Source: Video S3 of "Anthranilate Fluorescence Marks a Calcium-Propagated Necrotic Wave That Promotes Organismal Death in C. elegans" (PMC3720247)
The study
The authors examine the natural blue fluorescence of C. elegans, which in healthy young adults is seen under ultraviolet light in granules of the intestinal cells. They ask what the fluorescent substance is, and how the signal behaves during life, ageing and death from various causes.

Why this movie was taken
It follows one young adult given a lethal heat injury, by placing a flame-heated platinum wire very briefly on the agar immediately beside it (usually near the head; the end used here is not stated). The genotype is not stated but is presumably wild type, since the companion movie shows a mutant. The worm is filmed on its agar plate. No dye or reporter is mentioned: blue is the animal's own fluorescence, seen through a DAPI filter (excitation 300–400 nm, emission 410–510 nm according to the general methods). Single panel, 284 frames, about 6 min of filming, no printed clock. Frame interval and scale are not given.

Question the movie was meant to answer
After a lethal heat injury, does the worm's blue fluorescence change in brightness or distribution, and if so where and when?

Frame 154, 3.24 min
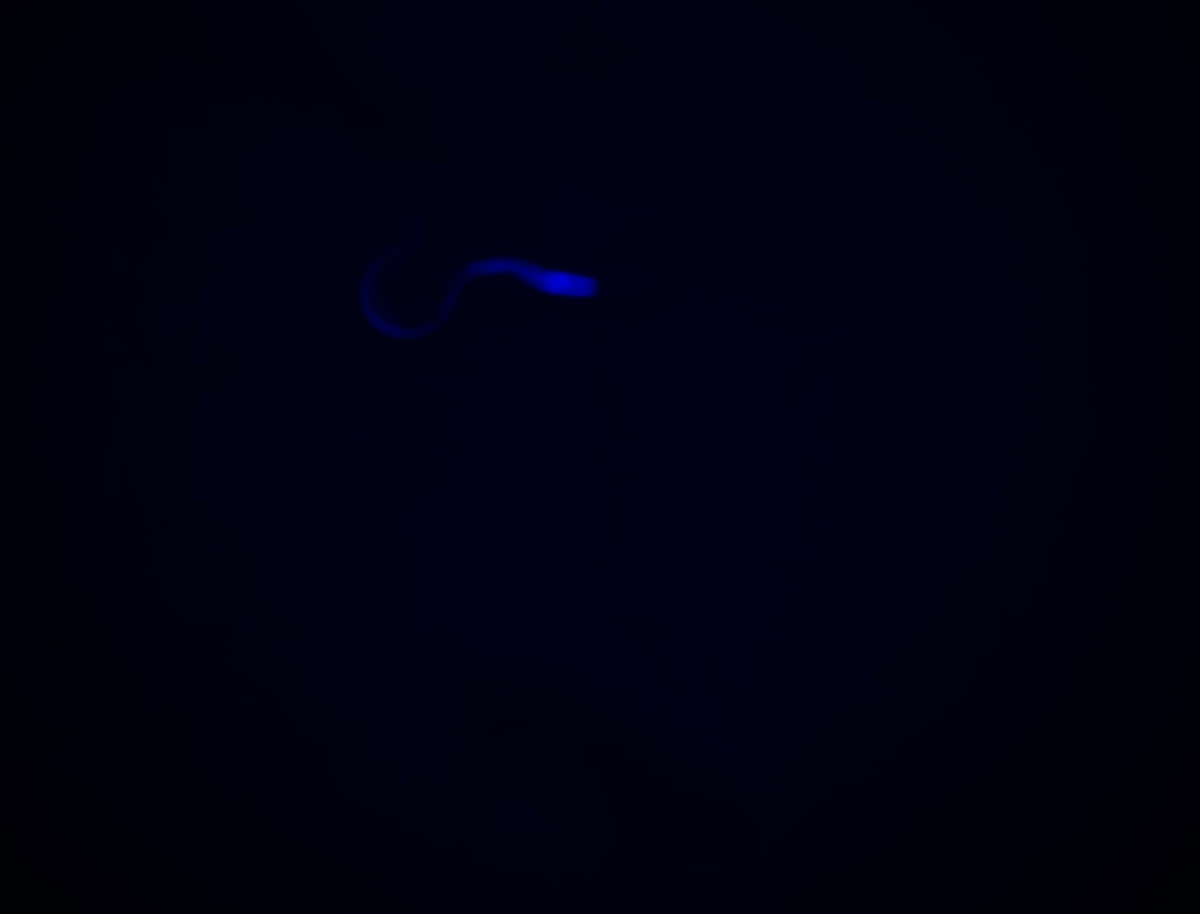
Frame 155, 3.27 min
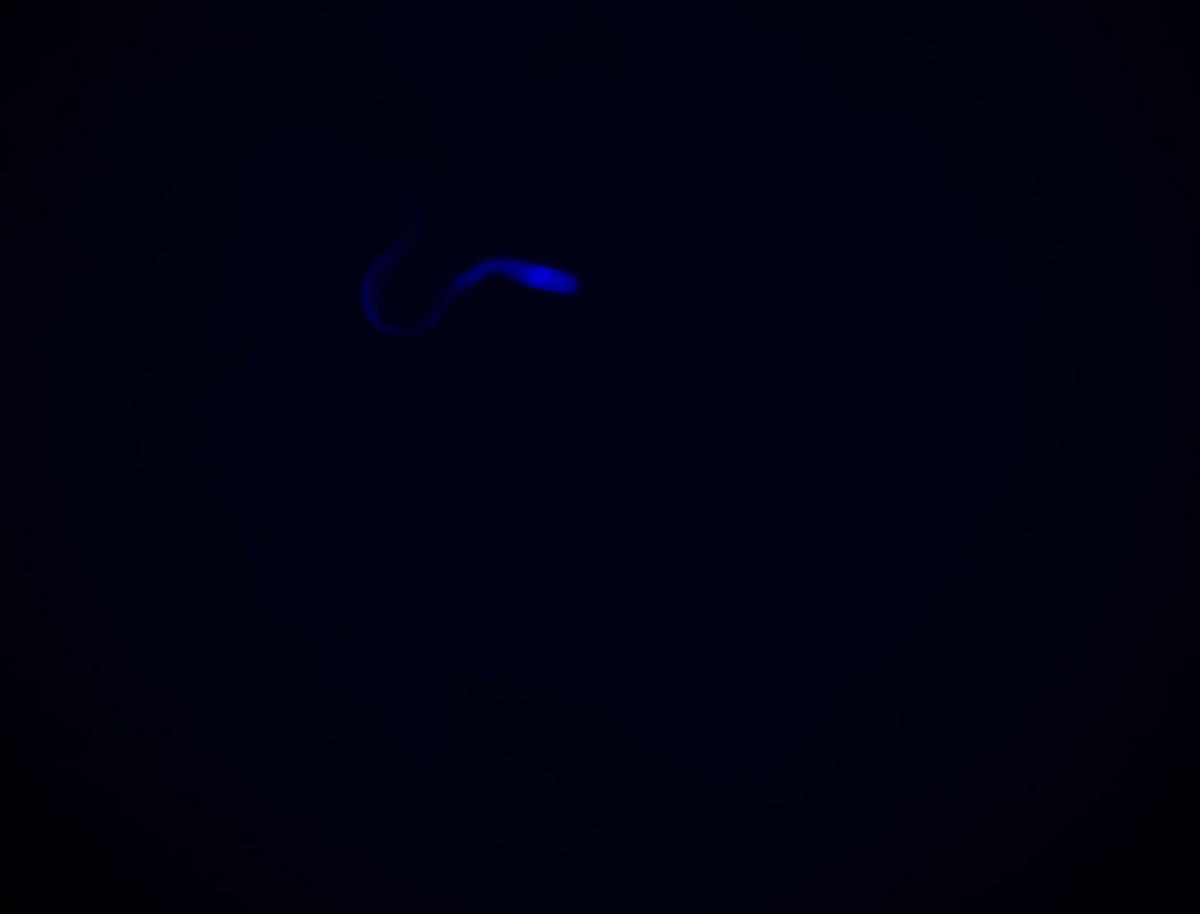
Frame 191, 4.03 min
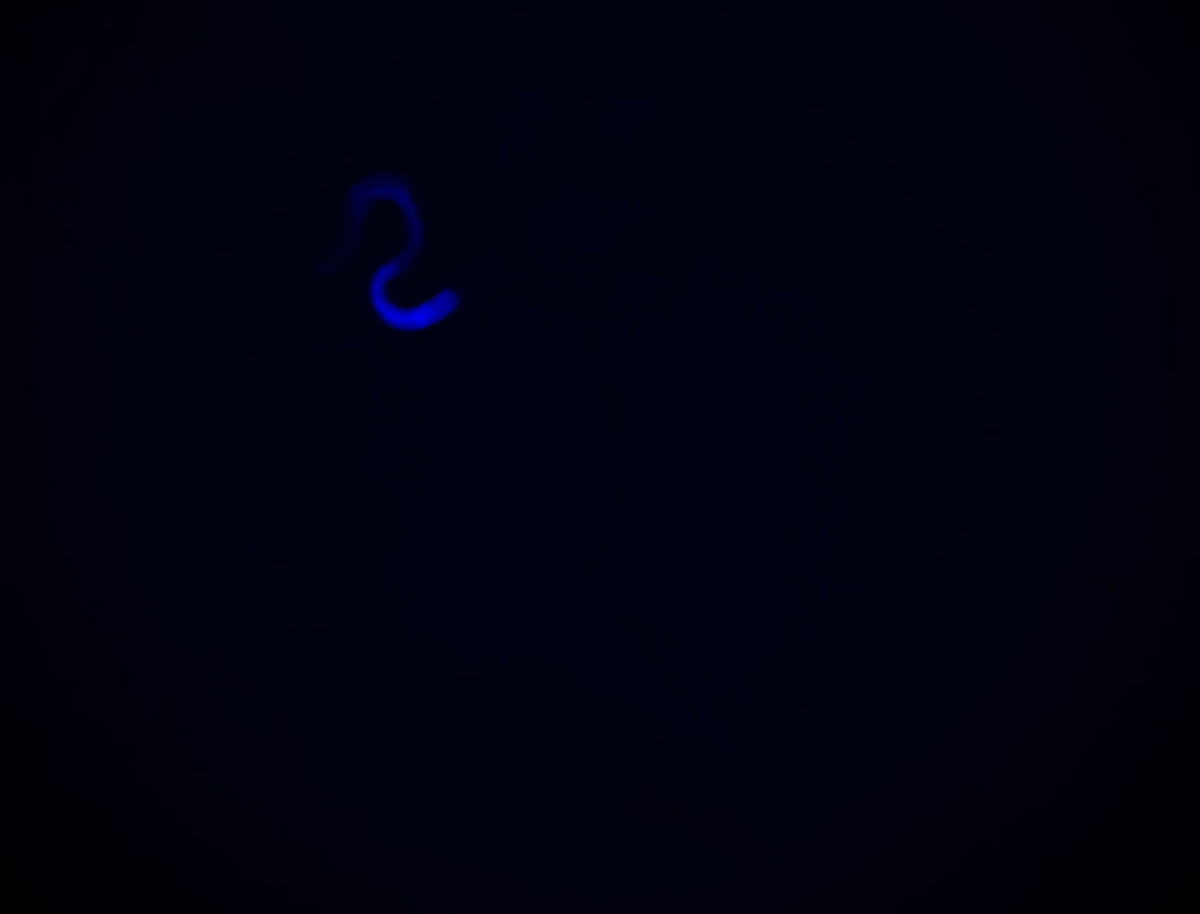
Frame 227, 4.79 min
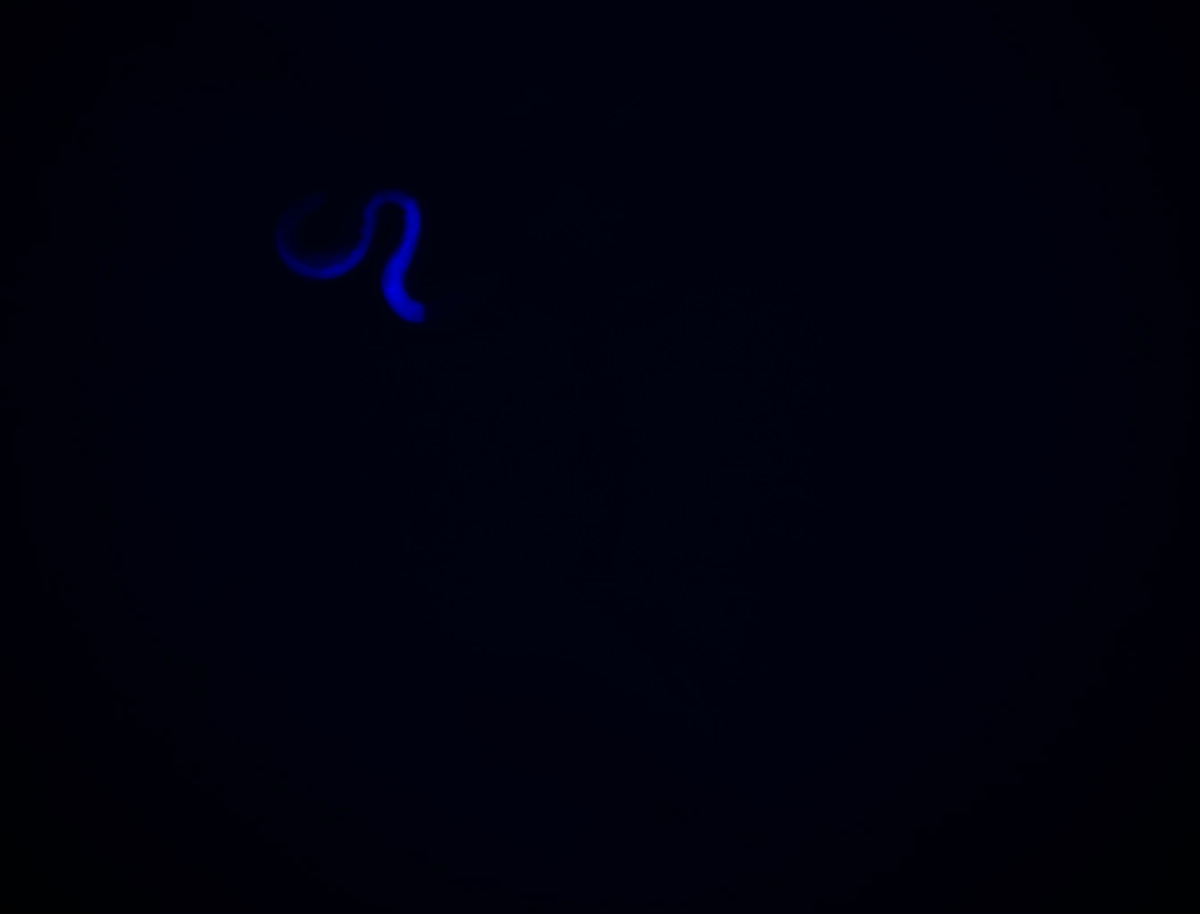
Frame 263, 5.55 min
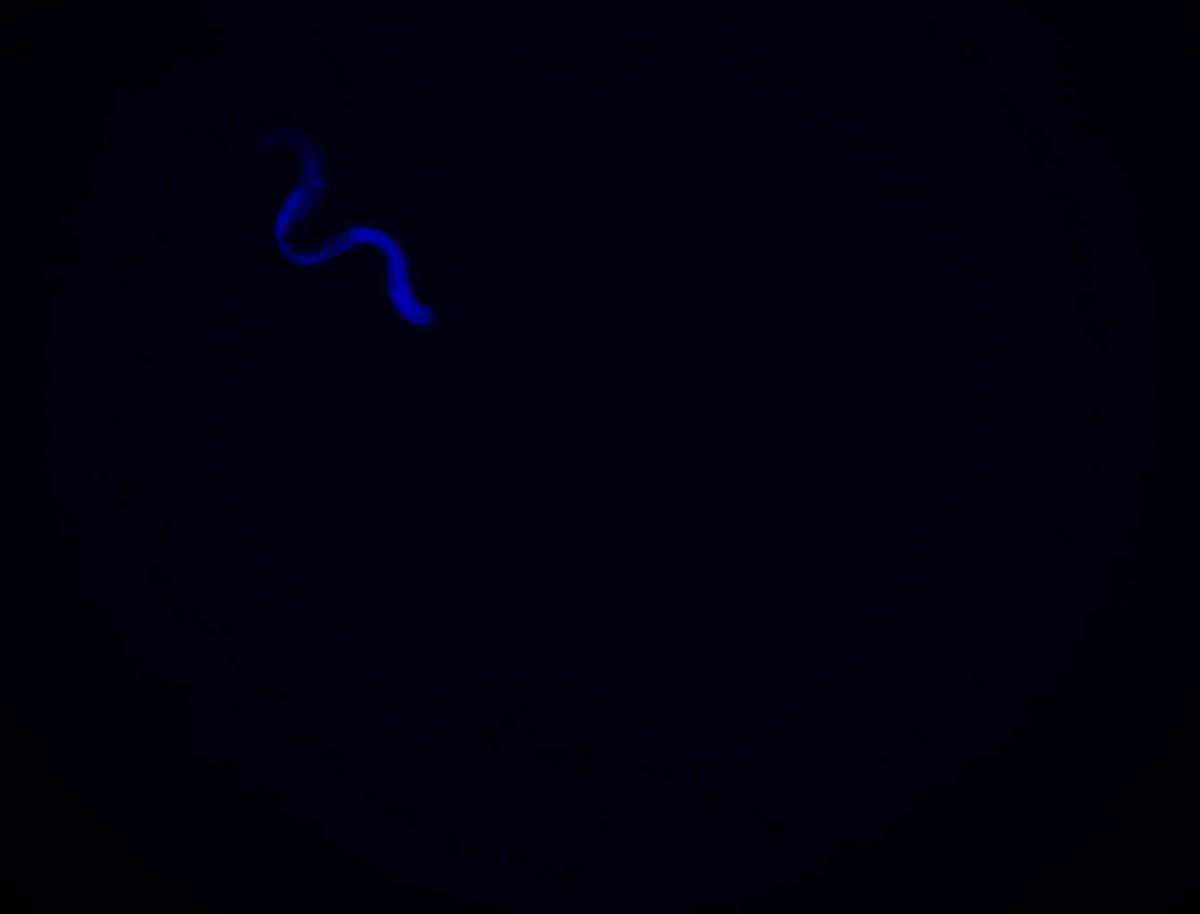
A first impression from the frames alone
Coordinated crawling begins and continues while most of the gut goes through its death-associated brightening. Seen: the gut near the burn is about half-brightened by 3.2 min. The worm then slides along its own curve from about 3.24 min, crawls until about 4.4 min, and makes a second strong effort from about 5.43 min that drags the burned end. The distant gut keeps rising throughout. Established: blue fluorescence of this kind is linked to intestinal necrosis around death. Inference: motor neurons and muscle outlast gut granule failure by minutes, so the gut signal marks death of an organ rather than of the animal. A stronger possibility is that gut cells are not yet dead when they brighten.

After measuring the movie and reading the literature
Burned worm crawls backward while its gut brightens
One worm with a fatal burn at one end, probably the head, lies nearly still for three minutes and then crawls in two bouts while the blue glow linked to gut cell death spreads along most of its intestine; no other movie of the study shows this.

This rests on one worm. Three tests that the wider claim needs are missing and cannot be run here: whether the brightened gut cells were dead, whether nerve and muscle were still active beside them, and when movement finally stopped.

What is seen is clear. For three minutes the burned worm shifts only slightly. At about 3.2 min it slides along its own body line: the burned half stays a median 6 px from the old line while advancing by a third of the traced length, and both bends followed (2 of 2) travel from the free end to the burned end. It quietens by about 4.5 min and makes a second effort from about 5.4 min, changing the whole posture. A faint tip beyond the bright end looks like the head, so the crawl is probably tail first. Drift or recoil is unlikely to do this.

The gut signal spreads over the same time: traced length above a low threshold goes from 48% (frame 146) to 98% (frame 284), and total signal more than doubles from frame 146 to 257. But 'half bright at the start' depends on threshold. By own half-rise, 2 of 17 gut positions had passed before the first bout and 17 of 17 before the second. The second bout is thus the stronger case for movement after gut brightening, although it follows the old track less exactly and its start could not be traced in 12 frames.

Some measurements speak against a clean reading. Length dips about 10% during the first bout and recovers, so a death-like contraction may accompany the crawl. Brightness steps up just as movement begins. The burned half may be dragged. Ultraviolet light could help cause movement.

It does not repeat: 0 of 5 other movies. The burned inx-16 worm is still, but its wave does not spread. The S2 worm keeps its pose, and 5 of 5 aged worms lose motion as the signal starts to rise.

The source paper already reports that blue rises before movement stops in ageing, and Fig 6B shows this worm in two poses. Fig S13A was not opened. The nearest paper, PMC5863043, places cessation of movement before contraction and the wave under peroxide. What is left as new is one worm crawling in an ordered way during the wave: a caution against taking the blue wave as the moment of death.

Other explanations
1. Stage or agar drift: <0.02. The body changes shape, bends travel and halves move differently. Background phase correlation was contaminated and not used.

2. Passive recoil, drying or surface pull: about 0.05. It would not be expected to make new bends at the free end or restart after 0.8 min.

3. Death contraction of muscle (PMC5863043): about 0.1 as the whole cause, because bends travel from free to burned end in bout 1. As something happening alongside the crawl it is open: traced length dips about 10% in frames 157-181 and recovers, within tracing scatter.

4. Posture or focus change mistaken for brightening: may explain part of the step at frames 153-157; not the rise from 134k to 254k before the crawl, while the worm moved little.

5. Gut cells still alive while brightening: cannot be tested; about 0.25 for the far gut in bout 1.

6. UV light contributing to movement: about 0.3. The S4 worm did not crawl under similar filming, which speaks against light always causing it, but it is a mutant. Light avoidance would still need a working motor system.

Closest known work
Nearest: PMC5863043, Galimov 2018 (opened by passages). Same: timing of muscle and gut events at death. With peroxide, body contraction follows shortly AFTER movement stops and is accompanied by the blue wave. Differs: whole-body insult; the passages read do not describe crawling during the wave. Left as new: ordered crawling of one locally burned worm during the wave.

PMC3720247 (source, opened by passages): blue rise starts before movement stops in ageing; same movie; crawling not described in passages read.

PMC4931842, Pincus 2016 (opened by passages): blue rises 6-12 h before death judged by stimulated movement, so overlap of residual movement and blue rise is known; aged worms, 8-hourly images.

PMC6718543, LFASS (opened by passages): movement cessation can be an inaccurate time of death in short assays.

PMC12610399 (opened by passages): light-induced gut granule flash in a moving animal; described as distinct from death fluorescence.

PMC3735983 and PMC9524676, opened by passages: nothing found on crawling during the wave.

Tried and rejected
First centreline tracing lost the dim half before about frame 100 and flipped ends; redone with adaptive thresholds, 272 of 284 frames traced. Background phase correlation for drift was contaminated by fading light, compression blocks and the worm itself; not used. A simple brightness sum fell at the end because the worm left the crop; redone in a larger crop. Reading the brightening as one front was dropped: a mid-to-rear focus also rises early, as the paper notes for some animals. 'Half the gut bright at onset' was narrowed because it depends on threshold. 'No shortening' was withdrawn after checking the length values in a check. Fig S3 was dropped as independent support because its worm looks like the Video S2 worm.

